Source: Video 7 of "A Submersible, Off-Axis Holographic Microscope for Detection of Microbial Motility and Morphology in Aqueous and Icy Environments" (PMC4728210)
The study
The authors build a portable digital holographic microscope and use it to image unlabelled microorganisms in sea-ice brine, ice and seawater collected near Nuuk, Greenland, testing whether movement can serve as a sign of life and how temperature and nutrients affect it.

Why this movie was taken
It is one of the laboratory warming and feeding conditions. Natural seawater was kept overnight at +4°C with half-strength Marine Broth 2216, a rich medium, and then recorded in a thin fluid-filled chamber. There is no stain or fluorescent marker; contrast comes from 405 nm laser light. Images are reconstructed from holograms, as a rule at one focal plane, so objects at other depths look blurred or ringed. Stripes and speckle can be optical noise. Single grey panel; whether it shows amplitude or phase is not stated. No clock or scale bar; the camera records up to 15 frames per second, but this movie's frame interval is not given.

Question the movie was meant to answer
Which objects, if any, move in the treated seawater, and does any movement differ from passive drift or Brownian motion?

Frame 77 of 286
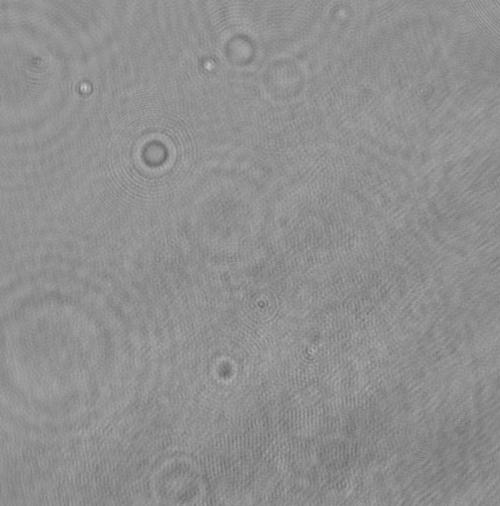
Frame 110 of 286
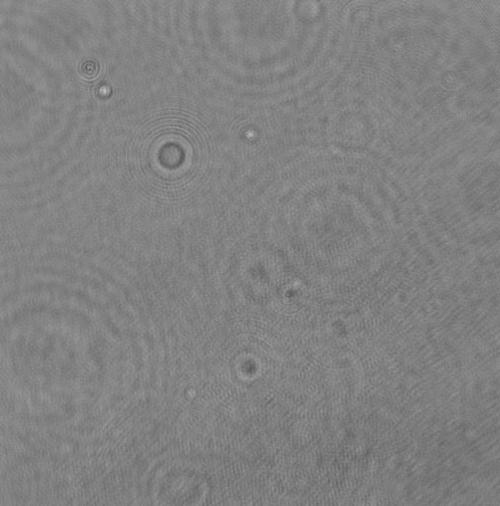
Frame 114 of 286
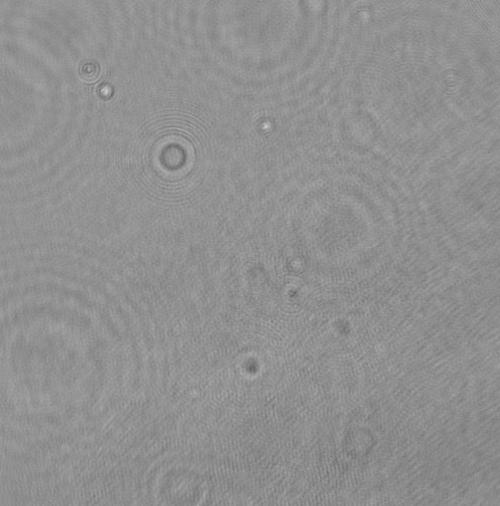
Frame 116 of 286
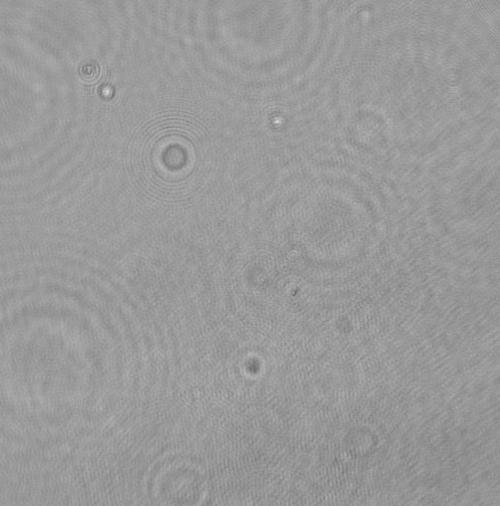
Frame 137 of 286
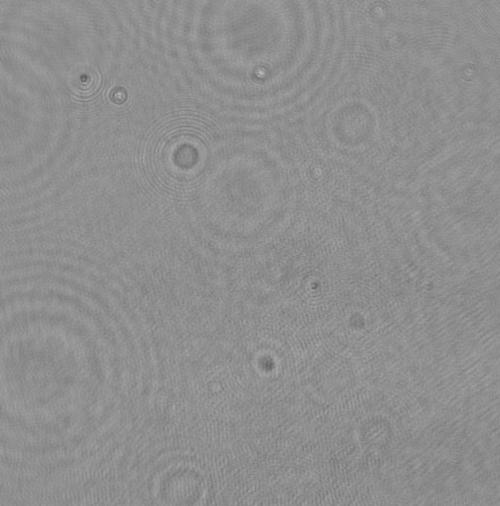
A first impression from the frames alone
The most out-of-focus bodies creep against the drift, so the chamber probably contains a slow return flow. The in-focus and moderately ringed bodies creep one way throughout. The two broadest ring systems slide slowly the opposite way and toward the lower edge. By rough reading from about frame 110 to the end, the upper one retreats by somewhat less than the large ringed body advances, and the left one retreats less. The ringed body at the lower edge hardly moves at all. One reading is that drift changes sign with depth, as in a sealed chamber with thermal convection, a leak or recirculation. The notes treated drift as one direction with varying speed. A counterflow does not undo the abrupt reversals of the swimmers, but it means that moving 'against the drift' is weak evidence on its own for any defocused body. It is also possible that a slowly moving ring is an optical element outside the sample.

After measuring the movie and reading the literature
Out-of-focus bodies drift against in-focus ones
In this one recording, all 13 strongly out-of-focus specks that could be followed slid the same way, largely against five specks near focus, so two differently moving layers of fluid overlap in the picture, but whether they belong to one chamber or to the microscope's two parallel channels is not known.

The first reader noticed that the two broadest ring patterns creep against the drift of the sharper bodies. They do. The upper ring moves (-27,+52) and the left ring (-18,+34) px per 100 frames, while the large near-focus ring moves (+53,+1) and other near-focus drifters up to (+80,-37); the lower ring is almost still. It is also more general: refocusing the frames numerically let me follow 13 wide-ring bodies, and 13 of 13 moved at 114-122 degrees, against 5 of 5 near-focus drifters at +11 to -25 degrees. The directions are far apart but not exactly opposite.

What causes this could not be tested. The clip is a single plane without scale, depth sign, temperature or blank-channel control.

Ring spacing gives relative defocus, and it changes little over the movie, so the far bodies are not plainly rising or sinking. Among the 13, speed is 31-44 near L 954-984, 65-74 near L 1120-1260, and 35-38 near L 1420-1462, with one outlier at L 1063. That resembles slow laminar flow in a bounded layer. It does not extend simply to the near-focus group, where two rings of nearly equal defocus differ in speed and direction.

Two explanations remain close. The microscope records a sample and a parallel reference channel together, and the same group later sometimes filled both. Bodies in the reference channel would appear as permanently defocused rings with their own drift. The constant far direction, the fall in speed toward L 950 and the lack of linked bodies between L 350 and 950 favour this. Against it, the paper calls the reference fluid-only, parallel channels should share an axis, a free single-channel profile fits equally well (R2 0.81), and the gap is weak: a second search gave many candidates inside it that I could only dismiss by eye. I put the separate channel at 45% and counterflow in one chamber at 40%.

Other movies add little. S3 shows a similar divergence qualitatively; S4 is an enlarged crop of this recording; S8 and S9 gave no test.

The paper mentions drift, background currents and 'upstream' swimming, but in what I read not drift that changes with depth. The zig-zag swimmers of Fig 8E are unaffected. The lesson is modest: for a defocused body, moving against the drift is weak evidence of swimming.

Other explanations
A. Counterflow in one chamber (convection, leak, recirculation), the first reader's reading: about 40%. FOR: flow direction changes with defocus; a free cubic fits as well as a parabola (R2 0.81); at about 0.36 um/px (my inference from the spectral cutoff in a check and NA 0.3 of a sister instrument) the total depth could be about 0.8 mm. AGAINST: that cubic has walls at L 44 and 1538, which leaves the still ring at 349 and the near-focus speeds unexplained; with the other wall fixed at -400, -300, +250 or +370, R2 falls to 0.60, 0.66, 0.55, -0.27; the constant far direction.
B. In-plane settling or rising: about 8%. Speed follows defocus, but body size was not tested.
C. Optical element outside the fluid: about 4%. One rigid element cannot give speeds of 31-74 at once.
D. Apparent lateral motion from z-drift under tilted light: about 3%. Ring spacing is nearly constant.
E. Swimming: very unlikely for the 13; near-straight, parallel tracks.

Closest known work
Nearest: PMC5610429 (opened, passages): same instrument family; both channels are recorded simultaneously and both can hold sample. The passages do not report two drift directions in one view. PMC4728210 (opened): this recording; sample drift and background current mentioned, not its depth dependence. PMC8401815 (opened, passages): same group; passive motion in a two-channel chamber, uniform XY drift treated as subtractable. PMC4874365 (opened, passages): related microscope, 0.8 mm chamber; no drift profile found. PMC5321755 (abstract only): convective flow carrying particles in microchambers. Left as new: only the measured two-direction drift in this clip, 13 far against 5 near bodies.

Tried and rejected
Sign of defocus from ring phase: far rings 138-178 deg, near ones mixed; a reference-arm body mimics a sign flip, so undecided. Absolute depth: dropped because scale bars and field of view disagree. Velocity-matched stacking: 196 candidates above SNR 5, many inside the gap, mostly not separable from fringes and swimmers, so it neither proves nor refutes the gap. Fitting L for the small dim body gave 1341 on a profile with almost no rings, and the edge dot fitted poorly (R2 0.55); neither L is used as evidence. A check failed, a check returned nothing, a check ended before the S3 tracks, a check was saturated.

